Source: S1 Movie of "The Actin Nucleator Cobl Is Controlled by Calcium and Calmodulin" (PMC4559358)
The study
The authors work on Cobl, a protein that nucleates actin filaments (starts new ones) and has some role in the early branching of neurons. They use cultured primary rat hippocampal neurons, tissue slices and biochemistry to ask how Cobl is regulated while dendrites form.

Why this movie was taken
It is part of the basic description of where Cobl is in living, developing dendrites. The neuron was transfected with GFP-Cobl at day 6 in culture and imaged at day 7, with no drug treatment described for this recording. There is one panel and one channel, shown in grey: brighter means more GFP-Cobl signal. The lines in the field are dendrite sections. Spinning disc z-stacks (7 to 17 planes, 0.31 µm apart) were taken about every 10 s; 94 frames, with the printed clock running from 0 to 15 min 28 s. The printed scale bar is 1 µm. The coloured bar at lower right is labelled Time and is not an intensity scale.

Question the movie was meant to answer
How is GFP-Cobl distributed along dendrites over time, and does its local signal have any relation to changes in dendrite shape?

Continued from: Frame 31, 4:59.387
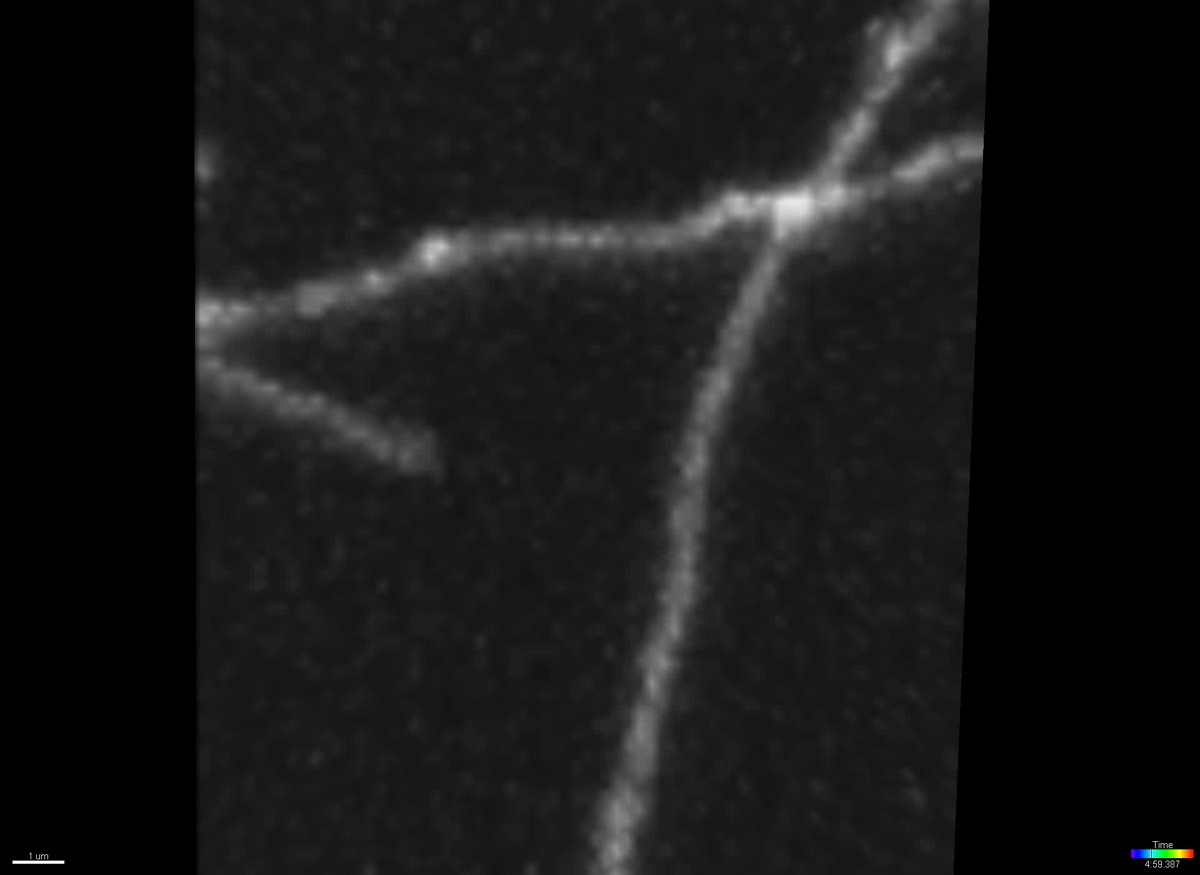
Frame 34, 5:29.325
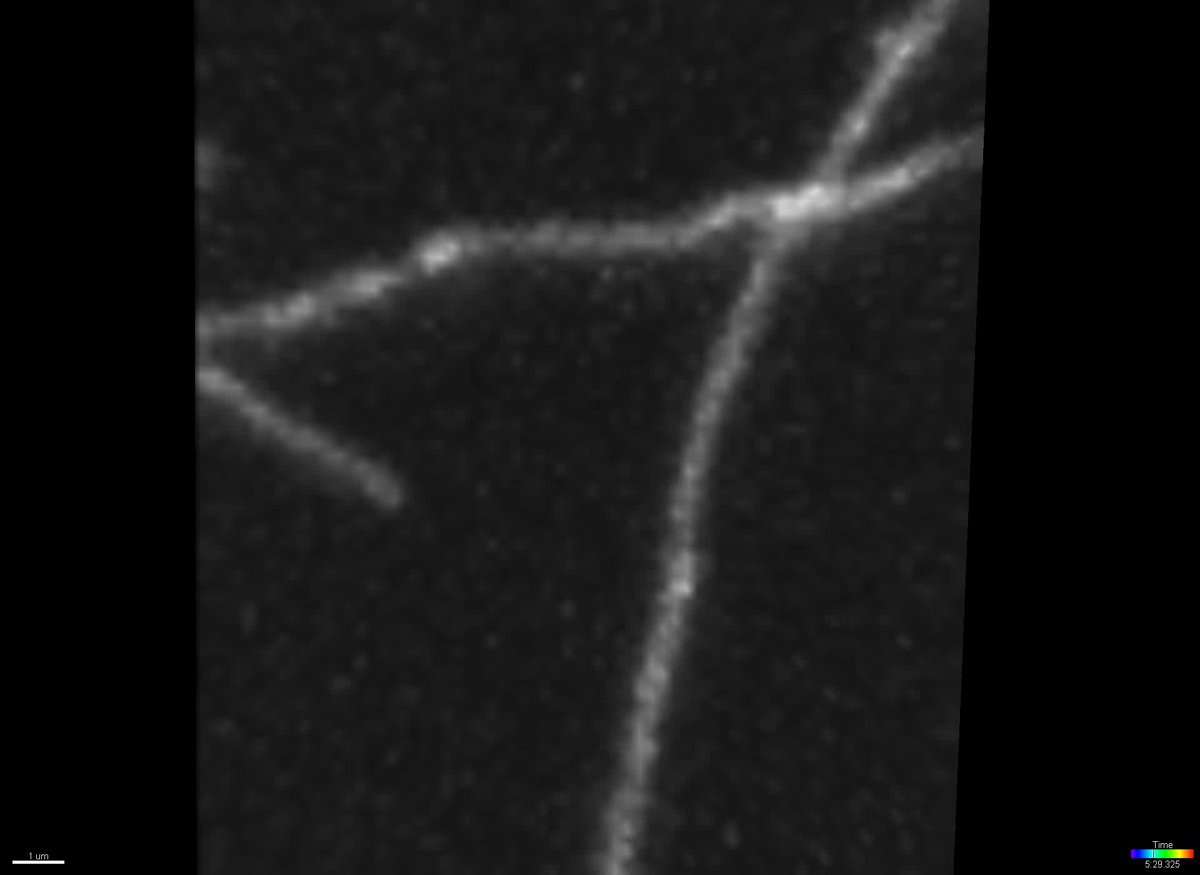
The neuron stops extending the long protrusion near the field edge and pulls it back. It shortens from about 5 to 4 µm in 10 s, as fast as it grew, and its tip briefly becomes ragged and brighter with GFP-Cobl. Loss of tip actin support or myosin pulling could do this, and the tip signal may simply be cytoplasm bunching as the process shortens. By 5:29 the protrusion regains roughly 0.5 µm, slims, and swings about 10° away from the dendrite, so it is still flexible, probably without rigid microtubule support.

The GFP-Cobl rise at the dendrite edge fades as the protrusion shortens, which weakens my suggestion that it was resupplying outgrowth.

The bend patch sharpens at 5:19, then broadens, still without a protrusion: Cobl can persist at a site for over a minute without visible outgrowth. Patches between bend and edge keep rearranging. Cobl spreads along the dendrite at the crossing, and the recurrent site on the long process keeps only a dimmer nub.

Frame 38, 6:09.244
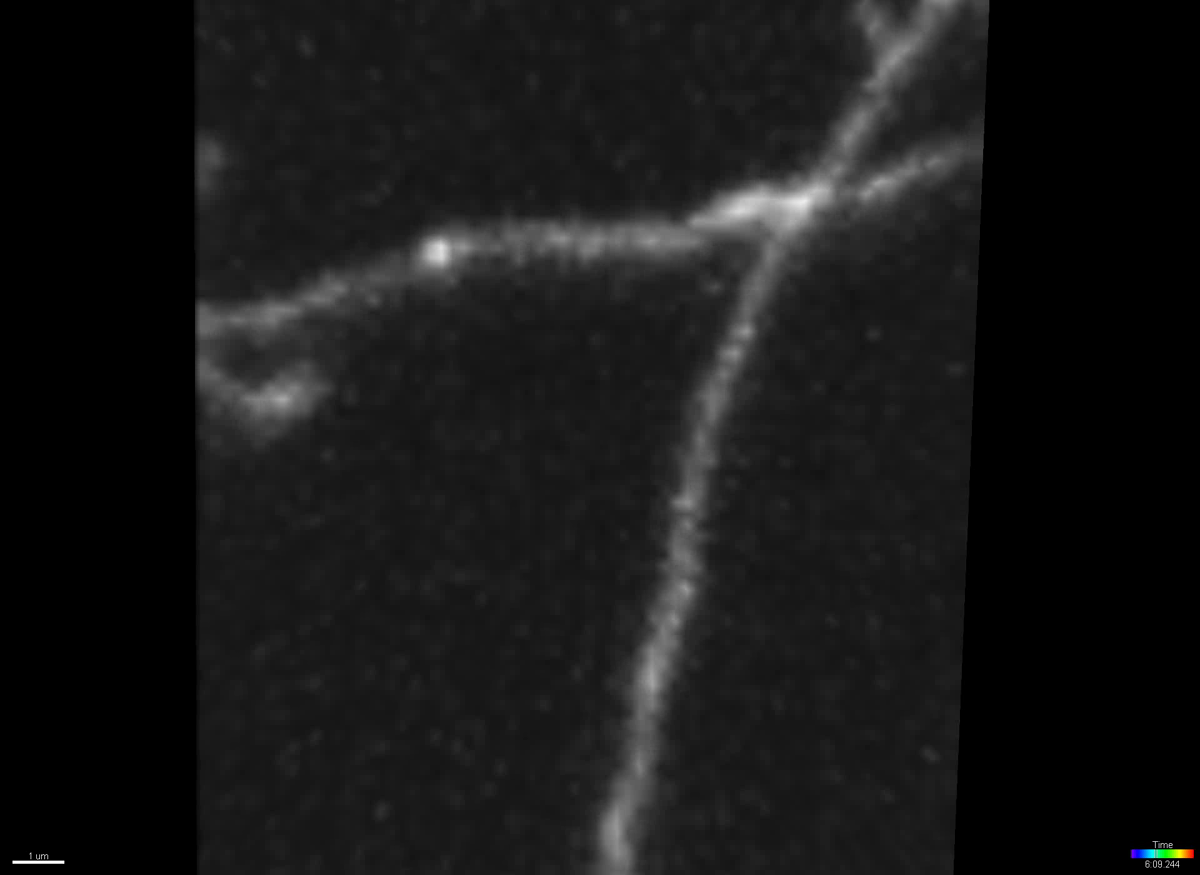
The neuron keeps withdrawing the long protrusion near the field edge, so the small regain at 5:29 did not stabilise it. It drops from about 4.5 to 3 µm in 10 s while swinging toward the dendrite, then swings back and stalls near 2.5 µm as it thickens. By 6:09 it has curled into a hook, with GFP-Cobl brightest along its outer part. A bent, thick remnant suggests lost actin stiffness or uneven pulling. The brightening comes after the main shortening, so it probably reflects compacted cytoplasm, although new Cobl-driven assembly remains possible.

The recurrent site on the long process fires again: its nub flattens, swells by 5:59 and is a protrusion nearly 1 µm long by 6:09, dimmer than its base. This supports a lasting competent site.

The bend patch briefly spreads, then condenses, still without outgrowth. GFP-Cobl and width increase just before the crossing while the dendrite beyond it thins and dims, consistent with patch or cytoplasm movement back across.

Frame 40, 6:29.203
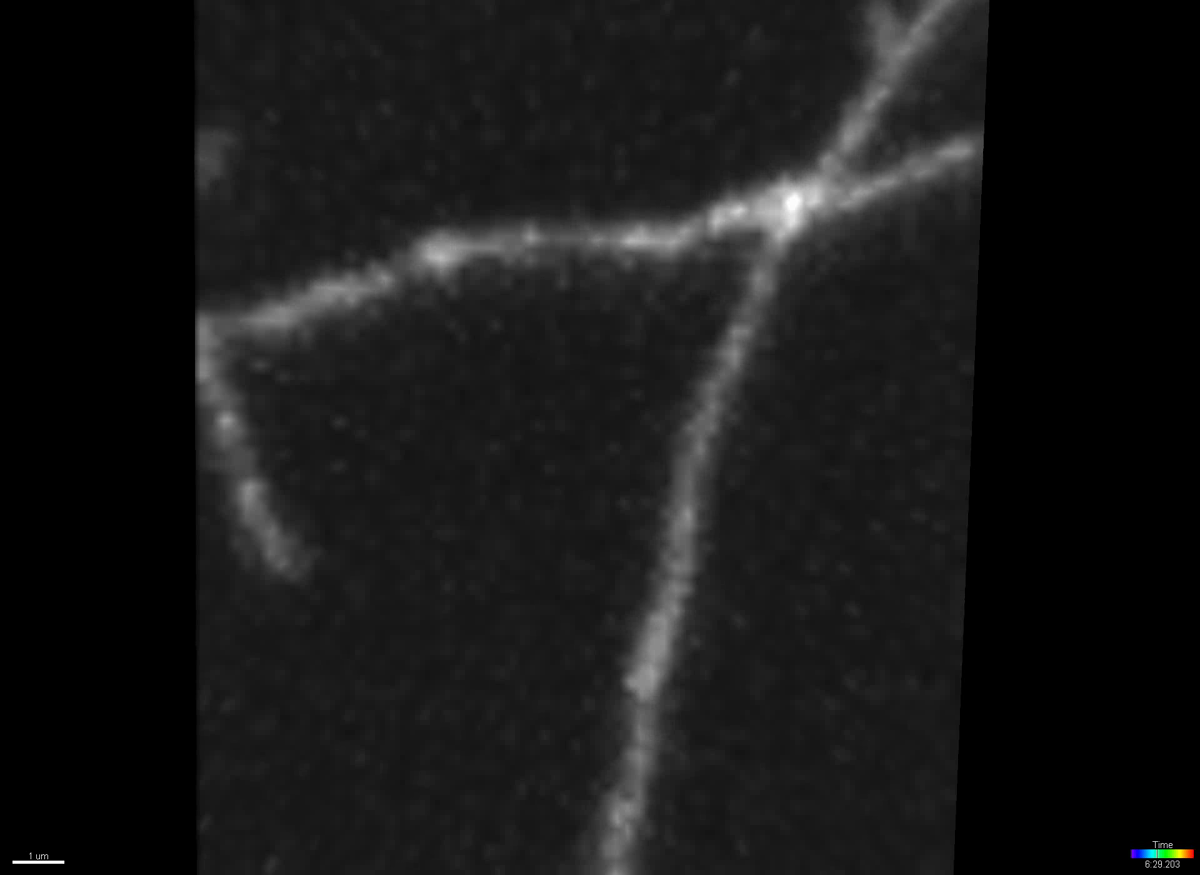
The neuron reverses the collapse of the long protrusion near the field edge. By 6:19 the hook has straightened into a thin process about 4 µm long, and by 6:29 it spans about 5 µm after swinging roughly 40° away from the dendrite, again meeting it at the field edge. Renewed actin assembly probably drives this, though uncurling and a base moving back into view account for some of the gain. My last note treated this as continued withdrawal, but it was a temporary retraction.

The hook's GFP-Cobl enrichment disperses as the process straightens. The longer process then thickens and brightens, with patches along its shaft but no strong tip peak. Simple dilution cannot explain that, so Cobl-containing cytoplasm probably enters from the dendrite, which also thickens between edge and bend.

The bend patch broadens and dims without outgrowth. The patch before the crossing shifts about 1 µm into it, and the dendrite beyond brightens. The recurrent side protrusion persists, slightly remodelled.

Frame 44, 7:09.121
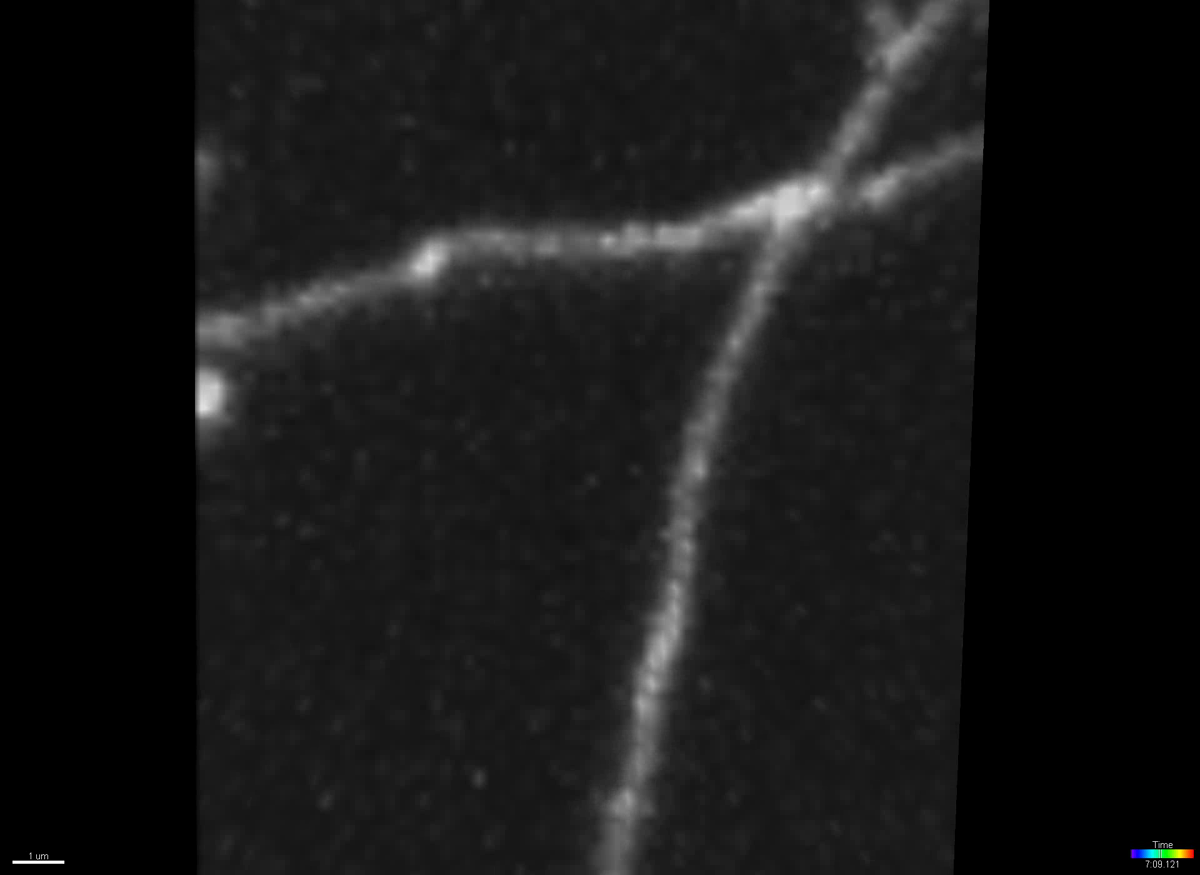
The neuron loses the long protrusion near the field edge again, so its recovery at 6:29 did not stabilise it. It buckles first: by 6:39 the shaft bows and the tip folds back toward the field edge, and the loop tightens by 6:49. About 2 µm of nearly straight process remains in view by 6:59, and only a rounded knob by 7:09. Bending this sharp again argues against rigid microtubule support; actin disassembly with myosin pulling probably follows, though part of the process may have swung out of view.

The knob's strong GFP-Cobl signal appears after shortening, as it did in the earlier hook. Compacted cytoplasm, or a process curled or seen end-on, explains it most simply, and new Cobl-driven assembly is unproven.

The bend patch recondenses into a compact spot while the dendrite between it and the edge thins, still without outgrowth. Cobl also gathers just before the crossing, then a small swelling forms beyond it. The recurrent side protrusion persists.

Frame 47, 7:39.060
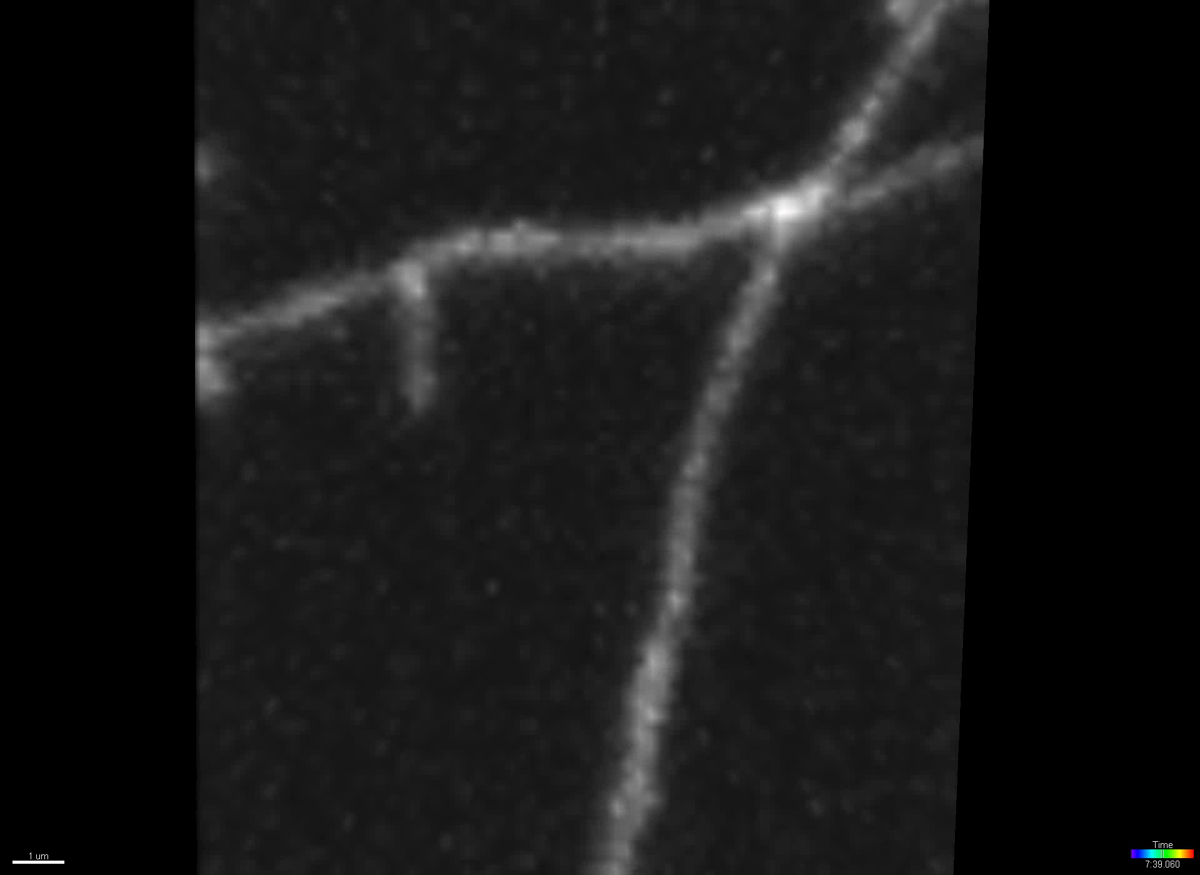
The neuron launches a protrusion from the bend again, within about 0.5 µm of where the one seen at 0:00 stood, after GFP-Cobl had lingered there for about four minutes without outgrowth. The patch first intensifies, to just over twice the neighbouring dendrite, and bulges outward at 7:19. By 7:29 a process about 2 µm long extends from it, reaching about 2.5 µm by 7:39, so growth begins fast and then slows. The base dims as the process lengthens, and the shaft carries weaker GFP-Cobl with no strong tip peak. The brief rise just before outgrowth fits Cobl seeding actin filaments that other factors then elongate. The patch was about as bright at 5:19 and 6:19, when nothing followed, so it may mark a primed site that waits for a further trigger. Cytoplasm draining from the bulge, or a protrusion first seen end-on and then swinging sideways, could look similar.

The knob near the field edge loses signal and rejoins the dendrite as a short stub, which supports dendritic origin and passing compaction. The swelling beyond the crossing disperses, while the long process shifts there, carrying the recurrent side protrusion largely out of view.

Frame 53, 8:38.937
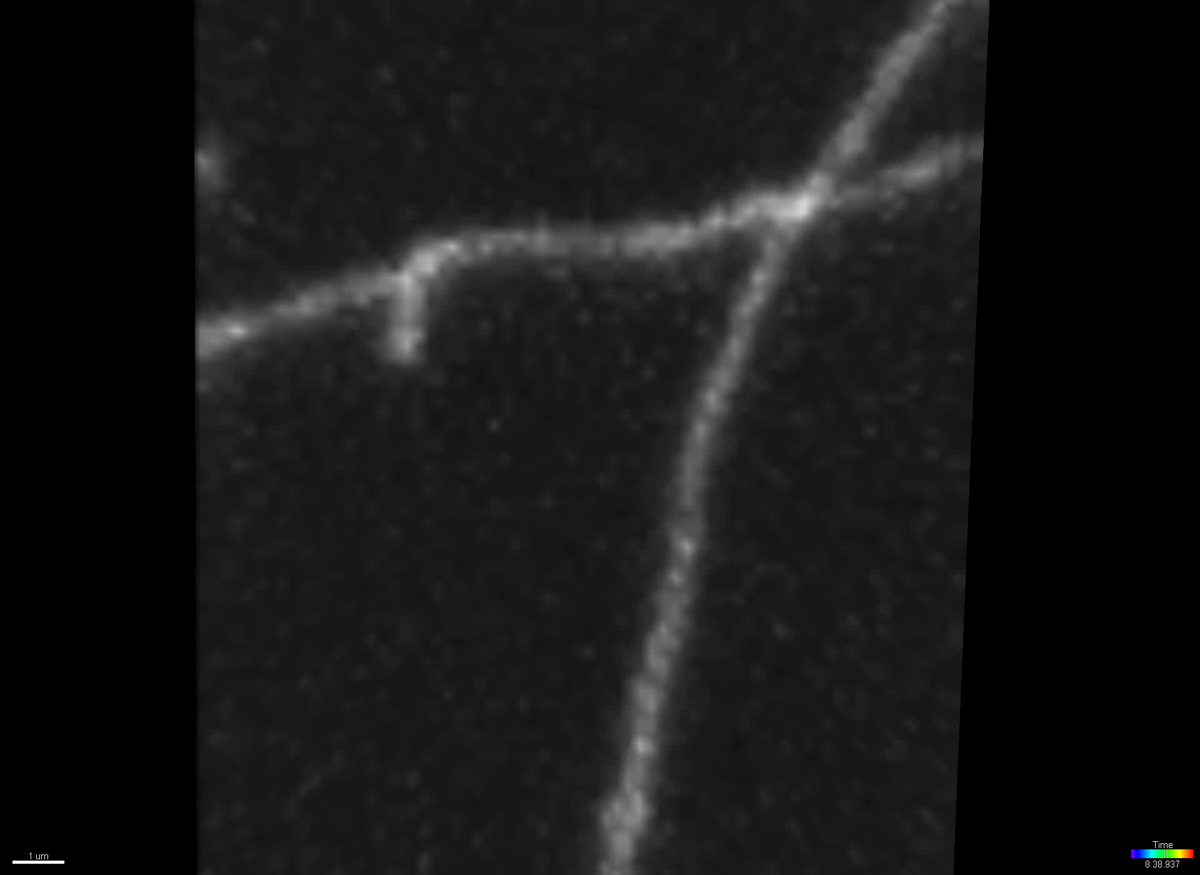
The neuron extends the protrusion at the bend further, then withdraws it, so roughly four minutes of earlier GFP-Cobl persistence did not secure a branch. It reaches about 3.7 µm by 7:59, hesitates, then shortens from about 8:09, fastest after 8:19, to about 1.6 µm. It also swings from side to side, which suggests little rigid microtubule support. Declining actin assembly with myosin pulling probably drives the withdrawal.

The base loses its Cobl peak as the protrusion lengthens, and no lasting tip peak forms. By 8:38 the base and adjoining bend brighten again, after most of the shortening, so returning cytoplasm is the simplest explanation. Cobl regathering to prime another attempt is possible, and regrowth from here would be a useful test.

Near the field edge, the remaining stub is absorbed into the dendrite. The recurrent protrusion on the long process comes back into view as a short projection by 8:19–8:29, then disappears by 8:38, leaving a smooth shaft.

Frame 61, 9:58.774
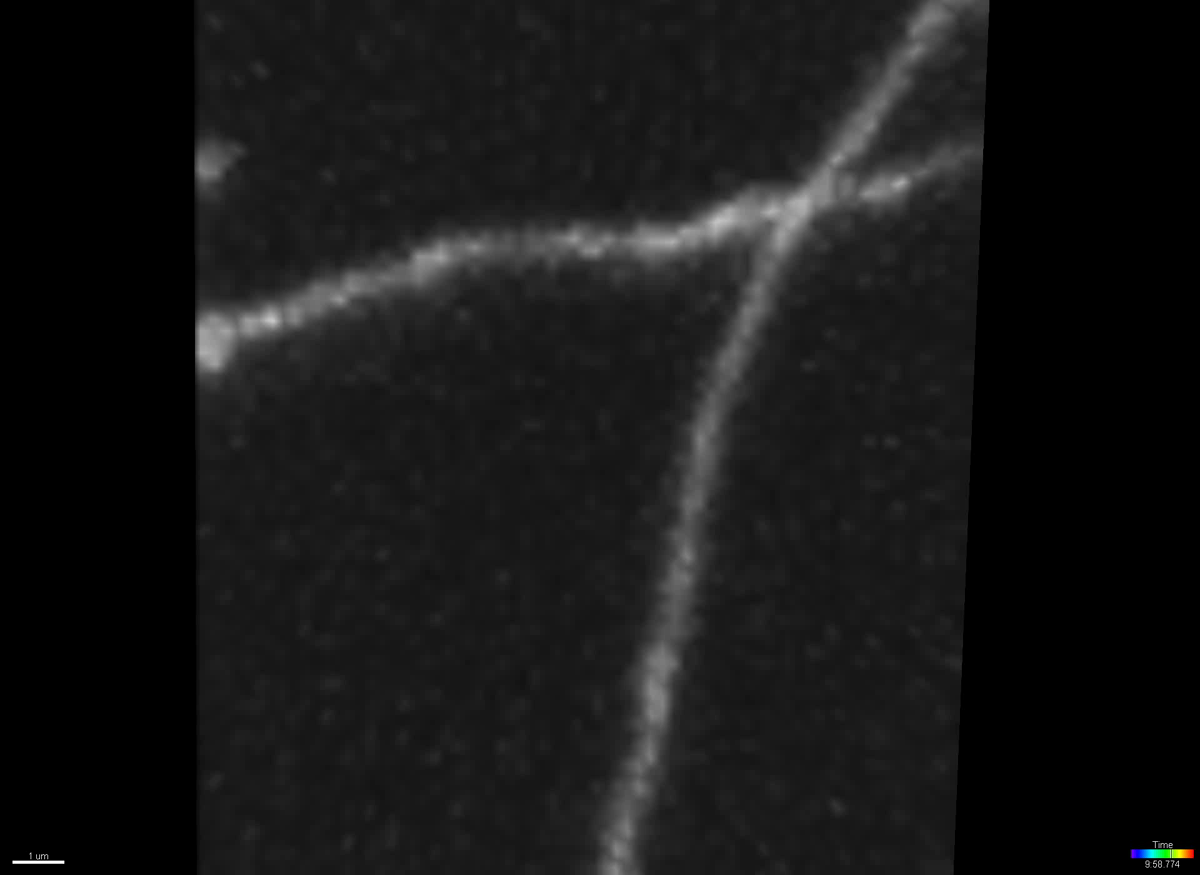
The neuron fully absorbs the protrusion at the bend, and no new one follows. It shrinks to a bright knob by 8:49 and by 9:09 is only a compact, intense GFP-Cobl spot in the shaft, which spreads and dims over the next 10–20 s. A peak that follows retraction and disperses without outgrowth favours cytoplasm, probably with collapsed actin, draining back, rather than Cobl priming another attempt. A bright spot therefore has different meanings before and after a protrusion. The sharp step in the dendrite also smooths out, perhaps because the protrusion had been pulling on the shaft, though membrane re-absorption alone could do this.

Cobl next builds up where the dendrite meets the field edge: bright by 9:19–9:29, then a widening bulge on one flank by 9:49–9:59. Signal again precedes or accompanies swelling, making this the new test site, although material may be entering from outside the field.

The separate process reappears as a short stub that repeatedly changes length. The long process stays smooth, without restarting its recurrent protrusion.

